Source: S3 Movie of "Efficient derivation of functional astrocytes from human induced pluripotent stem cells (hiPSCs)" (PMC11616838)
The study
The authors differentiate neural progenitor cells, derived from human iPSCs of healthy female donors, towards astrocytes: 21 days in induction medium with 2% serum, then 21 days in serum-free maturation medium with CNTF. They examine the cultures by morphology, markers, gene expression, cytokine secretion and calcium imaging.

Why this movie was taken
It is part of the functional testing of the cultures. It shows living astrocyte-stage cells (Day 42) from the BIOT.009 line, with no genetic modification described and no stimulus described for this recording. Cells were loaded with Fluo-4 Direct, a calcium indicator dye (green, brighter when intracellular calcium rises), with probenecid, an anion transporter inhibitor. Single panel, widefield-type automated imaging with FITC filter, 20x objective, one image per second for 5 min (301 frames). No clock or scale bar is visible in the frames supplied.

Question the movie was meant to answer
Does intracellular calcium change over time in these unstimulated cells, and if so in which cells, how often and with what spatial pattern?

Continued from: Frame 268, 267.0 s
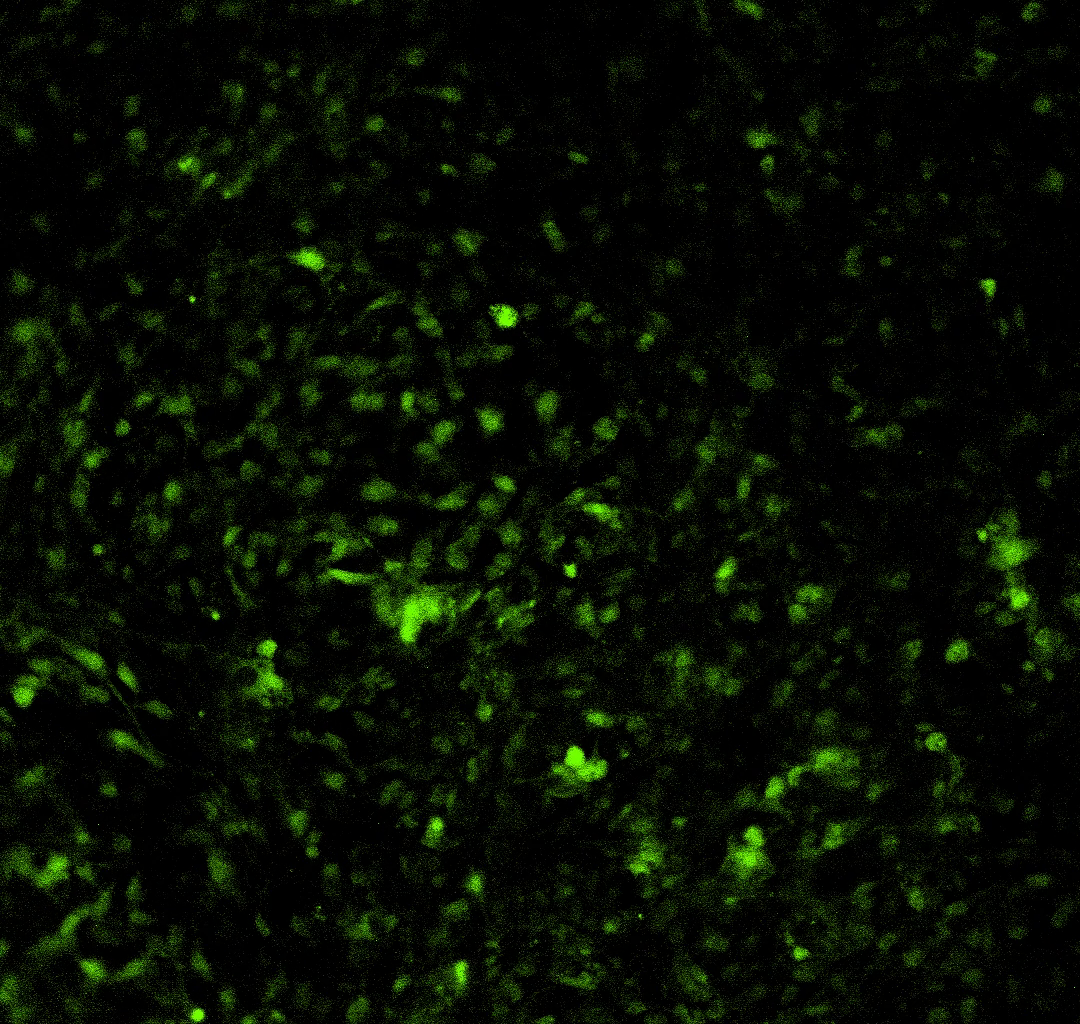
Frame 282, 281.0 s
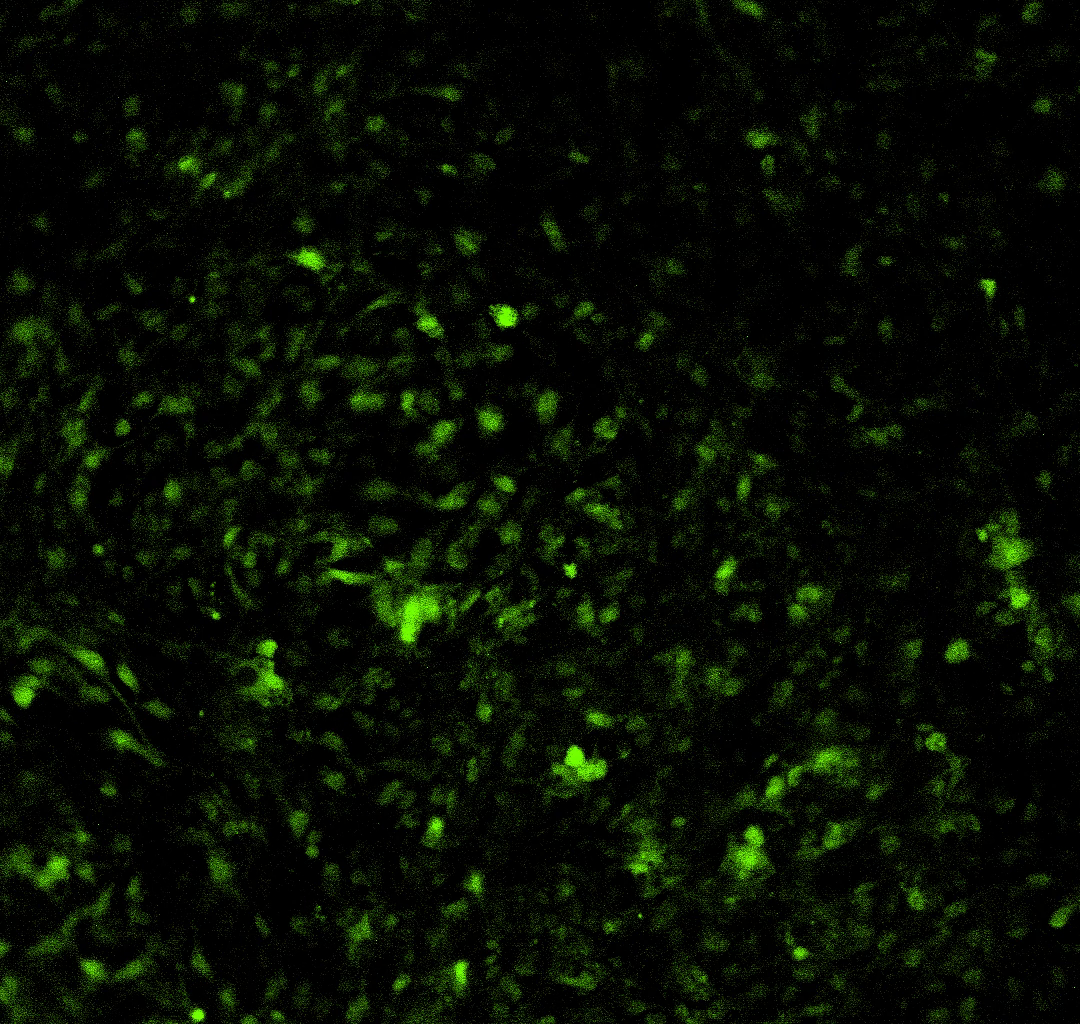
More astrocyte-stage cells raise their calcium as several earlier responders recover. Near the far lower right edge, an elongated cell rises about fourfold between 267 and 276 s and is starting to fall by 281 s. It fired once before, near 206 s, so this is another whole-cell repeat after roughly 70 s.

Well above the central patch, left of the bright cell holding puncta, a moderately bright soma begins to climb near 270-274 s and is still rising at 281 s, when it has nearly doubled. It also rose near 81 and 190 s, more broadly. The gradual climb suggests release outpacing clearance by a small margin rather than one abrupt discharge. The punctate cell and the somata beside it do not change with it.

Near the top of the layer, a small cell flashes from almost dark to bright and back between about 276 and 281 s. It and the two fast cells to the lower right, one of which flashes again near 279 s, form a minority with events of only a few seconds.

The elongated cell right of the patch begins to dim, so its rise since 250 s was prolonged but reversible. The lower-left cells also fade after the slower of the two peaks near 270 s, probably as pumps restore low calcium. The patch core stays bright, and activity remains asynchronous.

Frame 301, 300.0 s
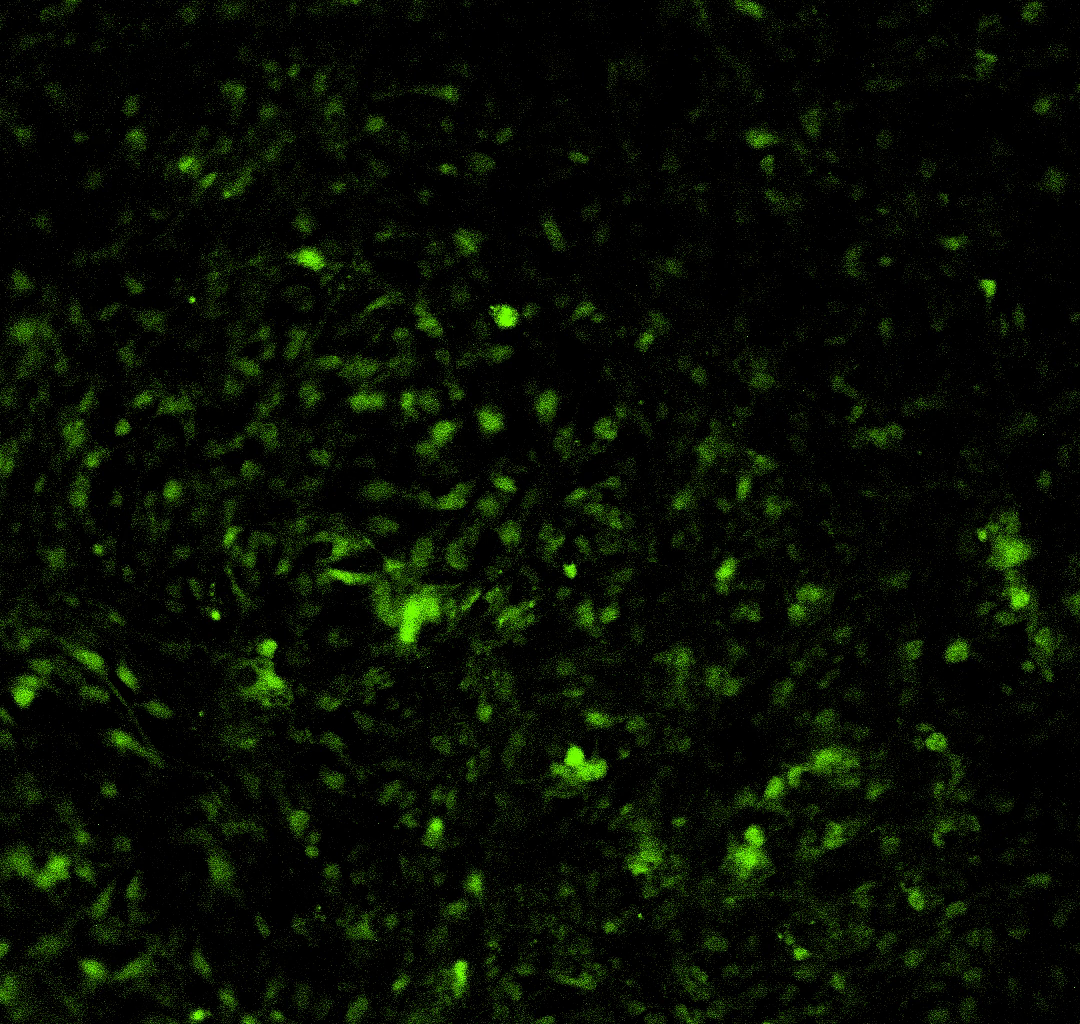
The astrocyte-stage cells stay active to the end of the recording. The soma left of the punctate cell peaks near 287 s, then falls and is close to its earlier level by 300 s. It spent about 15 s above half of its rise, probably until pumping overtook release or entry. The elongated cell near the far lower right edge returns almost to baseline.

Two other rises begin about 283-290 s. An elongated cell left of and above the central patch roughly triples by 290 s, then is well down by 300 s; it rose before near 232 s. The small soma in the sparse upper right region rises again by 290 s and remains raised. It is the one that first fired near 71 s and has done so several times since. Their separation makes a shared wave unlikely. One fast cell to the lower right gives a sixth flash near 291 s. The compact cell at the bottom edge only now begins to dim, so it held high calcium or retained dye for over two minutes.

Over five minutes, a minority of cells showed spontaneous calcium changes, and about half of those fired more than once, typically around a minute apart. Apart from a loose group around the patch near 230-257 s, no ordered spread was visible. Weak coupling could explain this, as could probenecid limiting ATP release; without a comparison, the movie cannot tell. It also cannot establish the calcium source or the cells' identity.

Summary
Fluo-4 reports cytosolic calcium in these unstimulated astrocyte-stage cells. In astrocytes generally, IP3 receptors release ER calcium and pumps clear it; that mechanism fits here but was not tested.

Most cells stayed quiet throughout, while a scattered minority fired spontaneously, many repeatedly. The cell left of the central patch fired three similar whole-cell transients, near 57, 161 and 248 s, each rising mostly within 4-6 s and fading over some 20 s or more. The elongated cell on the patch's upper side rose four times, near 25, 89, 158 and 245 s. The cell beside the persistent punctum fired near 108 and 226 s. At 210-215 s, short processes brightened together with their soma.

Two small cells to the lower right gave much briefer flashes, six or seven each at gaps of about 30-50 s. Other cells stayed raised for 15-30 s and then recovered. These reversals suggest working clearance.

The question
Yes: calcium changes spontaneously in single cells, with fast rise and slower fall while neighbours stay steady, which bleaching or focus drift would not explain. Of roughly 640 countable cells, about 80 sites by a stricter cut-off and 124 by a permissive one were active (about 12-20%), giving about 150-250 events in 5 min. About half of the active sites fired more than once, with a median gap near 60 s, and the median event lasted about 15 s at half height. In astrocytes derived from another human stem-cell line, about 27% were active over 10 min, with a mean gap of about 93 s (PMC3342170).

Rises usually filled a soma, sometimes its short processes, and once apparently only one cell end. No ordered wave crossed the layer. Around the patch, several neighbours rose in a staggered left-to-right order over 227-257 s, but such local clustering was no greater than shuffled event times produce. A slow local relay remains possible. Neither calcium source nor cell identity is shown, and probenecid may have reduced coupling.

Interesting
Two tempos. A few small cells cycle within about 6-8 s, rising in about 2 s, while most events last two to five times longer. They could be neuron-like or immature cells, or astrocytes with small, fast-cleared loads; moderate-to-low confidence. Tetrodotoxin, IP3-receptor block and later staining of the same cells would separate these.

More events later. Detected events roughly double from the first 140 s to the next 140 s. The same trend appears in two companion recordings (progenitors of this line, and astrocytes of BIOT.021), so light exposure or settling after handling is as likely as a biological ramp. Varied illumination would test this.

A confined, recurring signal. One end of an elongated cell near the top brightens at 100-104 s, fades, and does so again at 187-192 s, each time rising in about 5 s and decaying over a minute or so. It could be a calcium microdomain; moderate-to-low confidence, since dye or the cell end may move. Membrane-targeted GCaMP with calcium-entry block would help.

Slow gain and sudden sustained load. The punctate cell above the patch and part of a cluster near the right edge brighten steadily, about 1.6-fold and 2.5-fold. A compact cell at the bottom edge jumps near 150 s and stays high until it begins to dim at the end. Calcium load or stress is possible; low confidence, as shape or focus could change. A ratiometric dye with a viability marker would help.

Fading puncta. Bright puncta below and right of the patch fade smoothly and are mostly gone by 215 s. A smooth decline favours bleaching or dye leakage over sudden vesicle release, but the cause is not shown. Lysosome labelling would help.

